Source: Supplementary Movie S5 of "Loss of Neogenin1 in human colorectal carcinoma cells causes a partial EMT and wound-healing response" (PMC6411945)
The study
The authors use siRNA to knock down Neo1 in Caco-2, a human colorectal cancer cell line that forms epithelial islands, and compare cell junctions, cytoskeleton, movement and gene expression with control-siRNA cells.

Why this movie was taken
It is the control half of a pair of live recordings of microtubule plus ends; the other half is Neo1 siRNA. Cells were transfected with control siRNA and a plasmid encoding EB1-GFP, then imaged 24 h later. EB1 binds the plus ends of microtubules, and its moving spots ("comets") are used to follow microtubule growth. Single panel, shown in grey: brighter means more EB1-GFP. Confocal microscope, 63x oil objective, one image every 2 s; the printed clock (min:s) runs from 00:00 to 01:58. The methods give 90 s in total, but the movie legend says 2 min, which fits the clock. No scale bar is visible and no scale is stated.

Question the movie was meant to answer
How do EB1-GFP comets behave in control cells (speed, distance travelled and duration), as a baseline for comparison with Neo1 knockdown cells?

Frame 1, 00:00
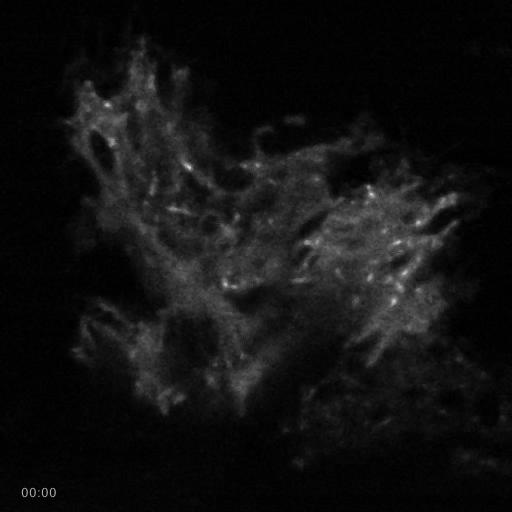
These are Caco-2 colorectal carcinoma cells carrying control siRNA, so Neogenin1 should be at its normal level, and they report microtubule growth through EB1-GFP. A microtubule grows by adding GTP-tubulin at its plus end. EB1 binds the newly added stretch and falls off as the lattice matures behind the tip, so each growing end carries a short comet that should fade when growth pauses or switches to shrinkage. Comet speed, path length and lifetime therefore describe growth episodes, while shrinking microtubules go largely unseen. The experiment needs these baseline values to ask whether losing Neo1 alters microtubule growth.

At the start, EB1-GFP is split between a diffuse, probably cytosolic pool that fills the cell bodies and pointed protrusions, and small bright dots and short streaks that are candidate growing ends. The candidates are densest near the protrusions on one side of the brightest region, with others scattered through the remaining cytoplasm, so many microtubules are probably growing at once. A neighbouring area is much dimmer, probably from lower expression or a different focal depth, and untransfected neighbours would be invisible. Dark gaps may be vesicles, nuclei or out-of-plane regions. One frame cannot show direction, or separate true comets from static EB1-GFP clumps; movement must decide.

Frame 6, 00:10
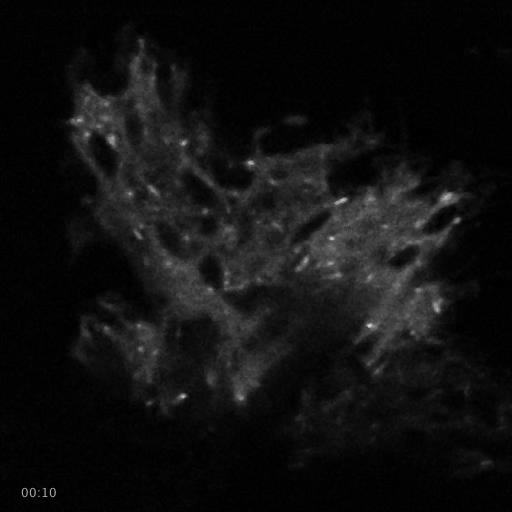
Microtubule plus ends are growing throughout these cells, and most bright EB1-GFP spots now behave as comets: within ten seconds they move, fade or are replaced, while the cell outline barely changes. EB1 is therefore probably exchanging rapidly onto fresh lattice from the diffuse pool. One streak advances along the strand bordering a dark gap between the left lobe and the cell centre, then fades by 00:10. A pair of spots shifts together toward the tip of a protrusion on the opposite side between 00:06 and 00:08, then is largely lost, as expected if growth stops near the edge. Fading could also mean the end left the focal plane.

A few spots hold position, notably one at the lower lobe's margin from 00:02 onward; it could be a stalled site, successive arrivals or a clump. A dark oval appears in the central cytoplasm by 00:08, probably a vesicle or vacuole entering the plane.

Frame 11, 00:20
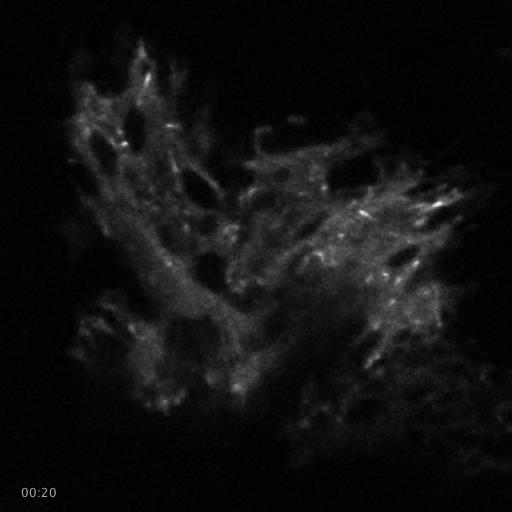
Microtubule growth continues at many sites, and nearly all comets visible at 00:10 have been lost or replaced by 00:20, so individual growth episodes are short, or at least stay in focus only briefly. Along the long band beside the left lobe, one EB1-GFP comet runs toward the cell centre from 00:10 to 00:14 in lengthening steps. By 00:16 several spots line the same band farther along, so this end may have grown on among others rather than stopped, and its episode cannot be timed. The cells keep their overall shape meanwhile, so turnover is at the microtubule ends.

Growing ends are also turning up in the protrusions. From 00:16 to 00:20, streaks gather near the tips of the right-hand lobe, mostly parallel to its fingers, and another lies along the narrow upper-left protrusion. EB1-GFP spots also appear in a lower finger of the right lobe from 00:14 and stay near its end, which could reflect successive arrivals or slowed growth. Cell geometry probably channels these ends outward, although two-second sampling makes comet identity uncertain.

A thin curved line below the central dark slit, clearest at 00:18, may be lattice-bound EB1-GFP or a membrane fold. The slit narrows, perhaps through slight focus change.

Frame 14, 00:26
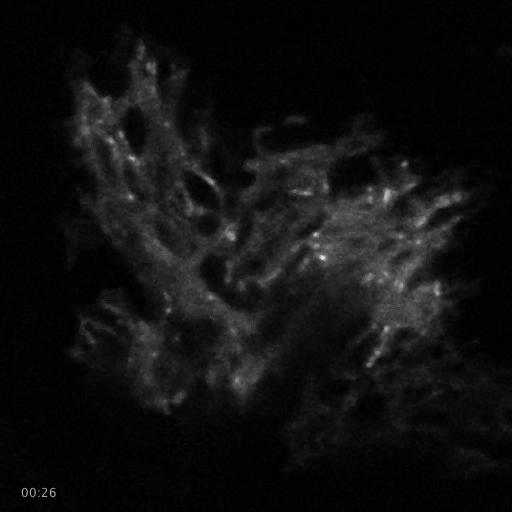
Microtubule ends keep growing across these cells, and the lower finger of the right lobe now favours successive arrivals over one stalled end. EB1-GFP brightens at the finger's base at 00:24 while its tip is faint, and by 00:26 several spots line the finger from base to tip. More than one plus end is therefore probably entering from the cell body, though two-second sampling cannot link every spot.

Growth is not only outward. Beside the dark gap between the left lobe and the cell centre, two ends run inward along opposite borders. One EB1-GFP streak advances down the inner border from 00:20 to 00:26 in long steps. A second follows the strand on the other border from 00:24, the same path and direction that an earlier comet took, so microtubules on that strand probably share a track. New streaks at 00:26 in the upper central region and near the right lobe's upper margin lie across its long axis, showing mixed orientations.

The dark oval in the right lobe progressively closes, probably a vacuole or gap leaving the focal plane.

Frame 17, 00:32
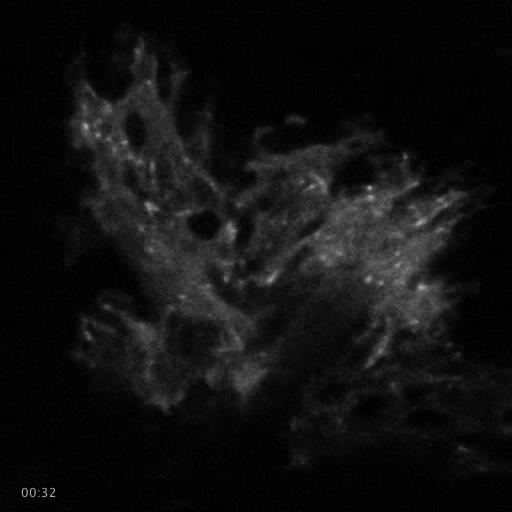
Individual microtubules can now be followed a little longer, and one growth episode probably outlasts the two-second flicker. The streak that appeared in the upper central region shifts stepwise over 00:26-00:30 toward the dark gap bordering the right lobe, then merges into a curved group of signals there by 00:32, so its end may be meeting or bending along that boundary.

The lower finger again supports repeated arrivals: EB1-GFP lies at its base and middle at 00:28 and near its tip at 00:30, as one end growing outward would look. Similarly, the band below the central slit is bright at its inner end at 00:26, dim for two frames, then bright at 00:32, suggesting track reuse. By contrast, a patch beside the round vacuole persists throughout, so it is more likely a clump or a local anchoring site than a single comet.

That vacuole-like space widens as the gap above it closes, by compartment movement or focal drift, which could also cut comet tracks short.

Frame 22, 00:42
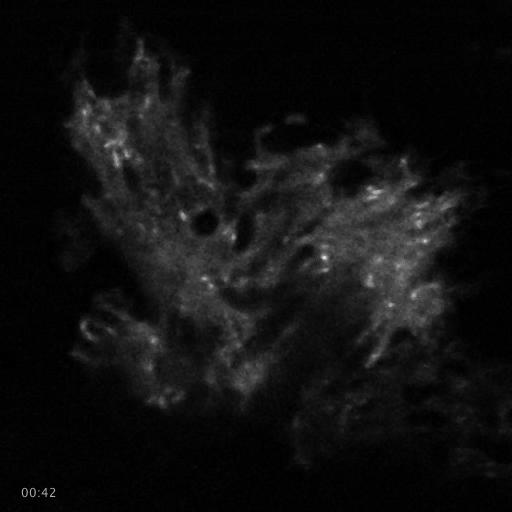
Microtubule growth continues at an apparently unchanged pace, and one episode can probably be followed for several frames. From about 00:36 to 00:42, a faint EB1-GFP streak leaves the lower central lobe and advances along a straight path into the dark area toward the right lobe. Its steps are uneven: the first is short and the next two are more than twice as long. The signal weakens as it goes. This looks like one end growing through thin or slightly out-of-focus cytoplasm, with growth speeding up or the microtubule coming to lie flatter in the plane.

Elsewhere, ends revisit the same places. Spots beside the central slit are bright at 00:34-00:36, nearly gone by 00:40 and back at 00:42, while those below the right lobe's dark gap dim at 00:36 and then return. Shared tracks or local capture sites could explain this. The patch beside the round vacuole also dims around 00:36-00:38 and recovers, which weakens my earlier reading of a static clump and suggests recurring EB1 binding there.

The left lobe's dark oval disappears as the central slit changes shape, so compartments are moving or focus is drifting; some comet losses may not be true growth endings.

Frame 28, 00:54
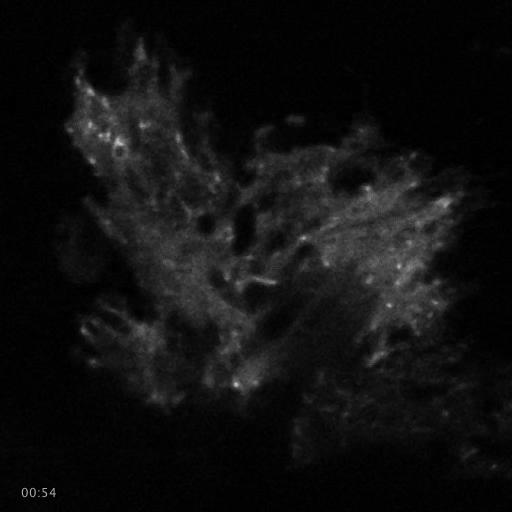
Microtubule ends keep reaching the cell margin, and one growth episode can probably be followed there. In the upper-left protrusion, an EB1-GFP spot advances toward the tip between 00:42 and 00:48 in uneven steps, then dims, as expected if growth pauses or ends at the edge. By 00:54 several new spots line the same margin. Near them EB1-GFP forms a small ring, perhaps ends curving around a vesicle.

In the right lobe, EB1-GFP draws a curved line leading into the lower finger at 00:44, and spots lie near its tip at 00:46-00:48, which fits continued delivery from the cell body. A bright spot deeper in that lobe at 00:50 becomes a streak pointing toward the outer margin at 00:52 and is largely gone by 00:54, so some episodes remain very brief in this plane.

A long straight line appears below the central slit within two seconds at 00:54. It is longer than most comets, so lattice-bound EB1-GFP or a microtubule entering focus is also possible.

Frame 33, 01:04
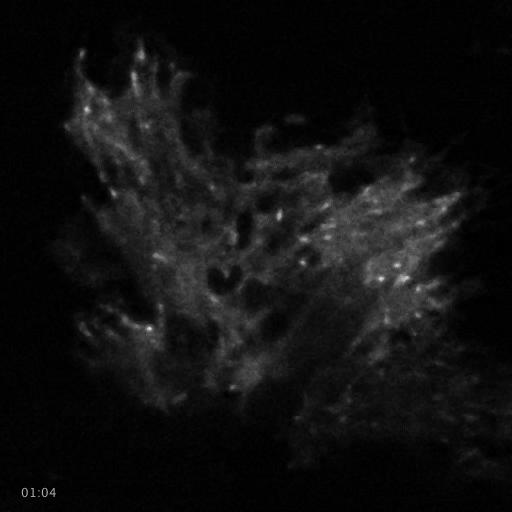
Microtubule ends in the upper-left lobe grow in opposite directions at the same time, and several episodes can be followed for most of this interval. One EB1-GFP spot enters the thin protrusion at the lobe's corner and climbs to its tip by 01:04, in steps that seem to shorten, as if growth slows where the cell narrows. Meanwhile, a streak on the lobe's outer margin runs back toward the cell body until about 01:00, with a spot just beyond it at 01:04. A third comet probably moves inward through the lobe from 00:56 to 01:02. Some ends therefore probably turn back near the edge, or start there, so growth is not simply radial.

The ring seen at 00:54 is replaced by a row of spots within two seconds, which weakens my vesicle reading and favours a chance grouping of ends.

Near the right lobe's dark gap, a streak lengthens from 00:58 and bends at the gap by 01:02, repeating the earlier path and supporting a shared track. The long line below the slit fades by 01:00 as dark spaces open there, so its loss may reflect focus.

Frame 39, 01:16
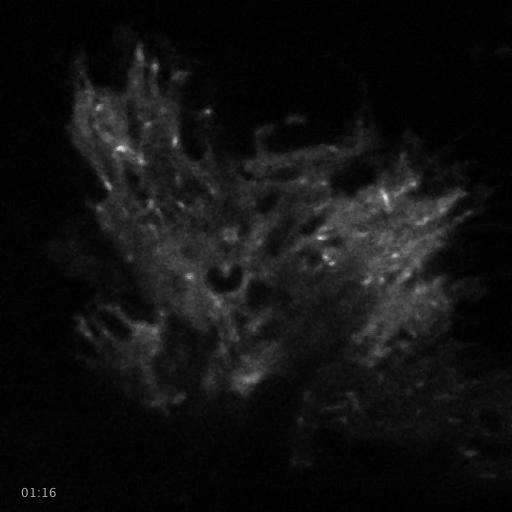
Microtubule ends here are doing three things at once: growing, ending at the edge, and probably lingering at fixed sites. One EB1-GFP comet runs inward toward the central slit from 01:04 to 01:08 in fairly long steps, then dims. In the upper-left lobe, another probably moves toward the cell body from 01:10 to 01:16 in short, even steps, so growth speed seems to differ between ends, although out-of-plane paths look slower.

The end that climbed the thin corner protrusion remains at its tip at 01:06, then fades, consistent with growth stopping there. The neighbouring protrusion keeps EB1-GFP at its tip throughout, which could mean successive arrivals or a persistent site. Likewise, two spots in the right lobe hold position from 01:08 to 01:16, so they are poor candidates for single growing ends and could bias comet lifetimes upward if counted.

EB1-GFP also recurs along one line above the round vacuole without steady advance, further supporting a shared track or bundle.

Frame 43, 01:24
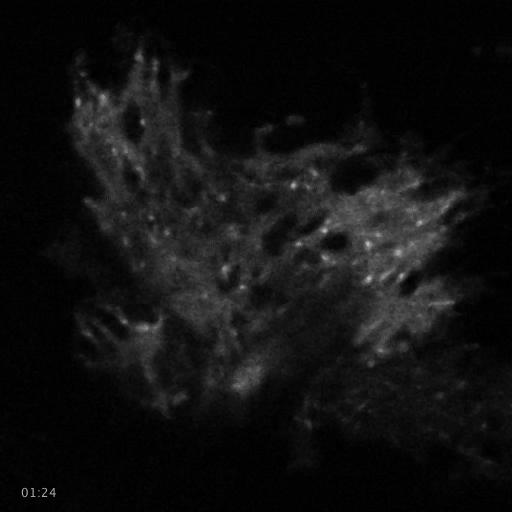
Microtubule ends keep growing into the protrusions. In the lower finger region of the right lobe, an EB1-GFP streak appears by 01:22 and reaches close to the outer margin as a thin line at 01:24. In the lower-left lobe, EB1-GFP flares at the inner corner of a band at 01:20, then spreads along it toward the fingers by 01:22. This fits outward growth along a shared track, though a crossing end could look similar. The bright end near the right lobe's upper margin is gone by 01:20.

The two right-lobe spots I noted as stationary now diverge: one persists and is brighter by 01:24, while its neighbour is lost at 01:20 and returns only weakly, partly as a streak. Closer to the round vacuole, a double spot bright at 01:16 fades by 01:18 and partly recovers by 01:24, and the strand above it breaks into beads. Repeated EB1 binding at local sites is therefore likelier than fixed clumps.

Dark ovals open between that strand and the double spot, near the lower finger and in the upper-left lobe, while the older vacuole in the cell centre narrows. Uniform focal drift alone explains this poorly; vesicles are probably moving too, and either could cut tracks short.

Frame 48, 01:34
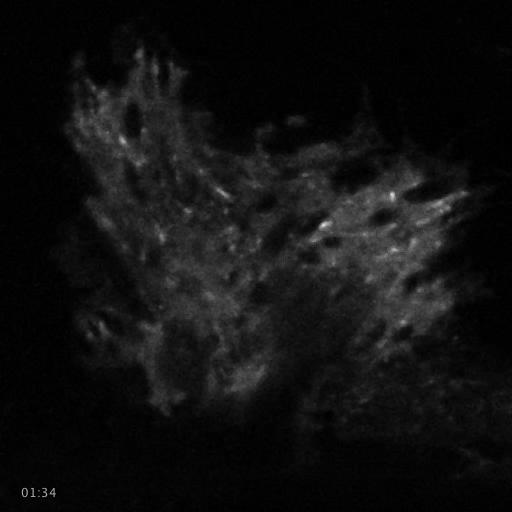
Microtubule ends now produce a brief group of inward-pointing comets. Where the upper-left lobe joins the cell centre, scattered dots give way at 01:32 to several roughly parallel EB1-GFP streaks. By 01:34 the longest has shifted slightly toward the centre while the others shorten toward spots, again showing that growth is not simply outward. From other work, comet length rises with growth speed (PMC13322201), so these ends may be growing faster, or simply lying flatter in the plane.

In the right lobe, the thin line near the lower finger's margin shortens in stages: its inner part is still bright at 01:26, only a spot with a faint tail is left at 01:28, and it is gone by 01:30. Growth ending at the edge fits this, although the signal is lost from the outside inward, so the end may have left the plane. The remaining fixed spot in this lobe stays visible until 01:32, then is lost, supporting temporary EB1 binding. The strand above the round vacuole dims at 01:30, then brightens strongly by 01:34, consistent with repeated arrivals along this track.

A dark oval opens steadily near the upper margin while the round vacuole shrinks, so compartment movement or focus still limits comet lifetimes.

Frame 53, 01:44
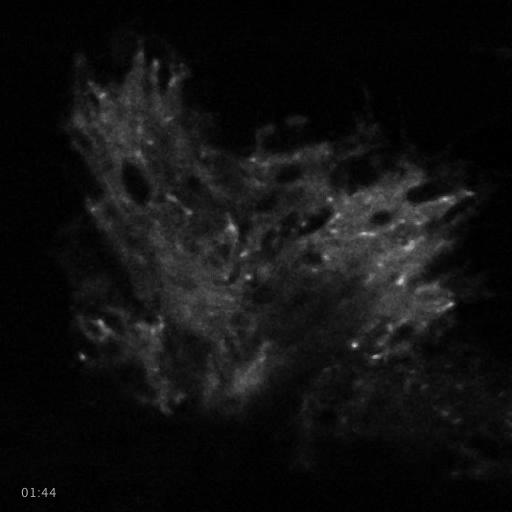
Microtubule ends in the right lobe now point mostly along its long axis, and one can probably be followed almost to the edge. An EB1-GFP spot near the outer margin advances in moderate steps from 01:40 to 01:44 and comes close to the tip. Deeper in that lobe, a tight cluster at 01:38-01:40 gives way by 01:42 to several roughly parallel streaks. These could be ends leaving a crossing point or new arrivals along a bundle; the sampling cannot decide.

The inward comet near the upper-left lobe takes another step toward the cell centre by 01:36, then is lost. At the right lobe's lower margin, one spot appears at 01:38, dims at 01:40 and returns in place, so a recurring binding site is likelier than a travelling end.

In the upper-left lobe, one dark oval closes by 01:40 while another opens deeper in. Both are visible at 01:38, so this is not one vesicle moving inward.

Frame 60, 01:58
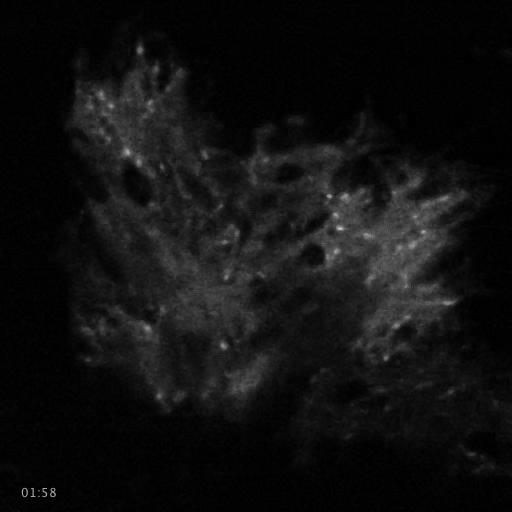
Microtubule ends are still growing across these cells at the end of the recording, although bright EB1-GFP spots are about a fifth fewer than in the first twenty seconds. Fine contrast also falls slightly, so focus or bleaching may explain this rather than slower growth. One EB1-GFP streak probably travels away from the right lobe's dark gap: it lies at the gap's upper end at 01:48, lengthens at 01:50 and reaches the notch in the upper margin by 01:52. Its leading end is lost by 01:54, when a round spot lies farther back. EB1-GFP is bright at that same place at 01:58 among several spots, suggesting a recurring site on a shared track. In the finger below, EB1-GFP holds the tip until 01:48 and is lost from it by 01:50; a long thin streak then advances toward it from 01:54 to 01:58, consistent with renewed delivery.

The patch beside the right lobe's round vacuole, a different site from the one beside the earlier vacuole, brightens to 01:48, almost vanishes at 01:52 and returns slightly farther out, so repeated EB1 binding fits better than a clump. The vacuole widens while a nearby oval closes, so compartments or focus still interrupt tracks.

As a control, these cells show brief, variable episodes in mixed directions; lingering sites should be kept apart from travelling comets. This movie alone cannot show Neo1's effect.

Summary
Microtubules in these control Caco-2 cells grow by adding tubulin at their plus ends, and EB1-GFP binds the fresh lattice from a diffuse pool, marking each growing end until growth stops or the end leaves focus. Growth continued from 00:00 to 01:58, while the cells largely kept their overall shape; bright spots became about a fifth fewer, which a slight loss of focus or brightness could explain. Most comets were replaced within ten seconds. Some ends probably grew to the margin and faded there, as in the upper-left protrusions (00:42-00:48 and 00:56-01:06). Others grew inward, including comets on both borders of the dark gap beside the left lobe (00:00-00:08, 00:18-00:30), the comet nearing the central slit at 01:04-01:08 and a group of parallel streaks at 01:32. EB1-GFP repeatedly returned to the right lobe's lower finger, the border of its dark gap and patches beside two different round vacuoles, which suggests shared tracks or local binding sites. Dark compartments opened and closed throughout, so some comets probably disappeared through focus or compartment movement, not because growth ended.

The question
The movie answers this partly. Control comets are numerous, mostly short-lived in this plane and mixed in direction. Those I could probably follow lasted about 4-10 s: 00:00-00:08 and 00:18-00:28 beside the left lobe's gap, 00:36-00:42 toward the right lobe, 00:42-00:48 and 00:56-01:04 in upper-left protrusions, 01:04-01:08 toward the slit, and 01:40-01:48 at the right margin. In two seconds they advanced roughly 1-5% of the width of the bright cell group, and in all about 6-15% of it, with uneven steps even along one path. These are not population averages: focus loss shortens tracks, successive arrivals can lengthen them, and the longest steps approach the typical spacing between neighbouring spots, so linking is often ambiguous. Without a scale I cannot give speed or distance in micrometres. A baseline needs calibrated, faster tracking of many comets, and Neo1's effect needs the knockdown recording.

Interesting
1. Ends grow inward as well as outward (00:18-00:30, 00:56-01:04, 01:32-01:34). Microtubules may start at non-centrosomal sites, since interphase microtubules in Caco-2 are mainly non-centrosomal with CAMSAP2 and CAMSAP3 at their minus ends (PMC11717264), or turn back at the edge. I am confident of mixed directions, but not of their origin in these cells. Co-imaging CAMSAP or γ-tubulin, plus regrowth after nocodazole washout, would test this.

2. EB1-GFP returns to fixed places. One patch beside the vacuole near the cell centre dims and recovers (00:36-00:42), another beside a later vacuole in the right lobe does the same (01:48-01:58), and the lower finger refills (00:24-00:30). The strand beside the left lobe's gap carries comets twice in the same direction (00:00-00:08, 00:24-00:30). This could mean capture sites or bundled tracks. I am moderately confident of recurrence, with little evidence for mechanism. Faster imaging with a microtubule label and a CLASP or adhesion marker would help.

3. Dark ovals appear, close or change shape within seconds, in opposite senses at the same time (01:24, 01:34). They may be moving vacuoles or gaps between cell folds that redirect microtubules. My confidence is low because focus contributes. Rapid z-stacks with membrane and fluid-uptake dyes would distinguish these.

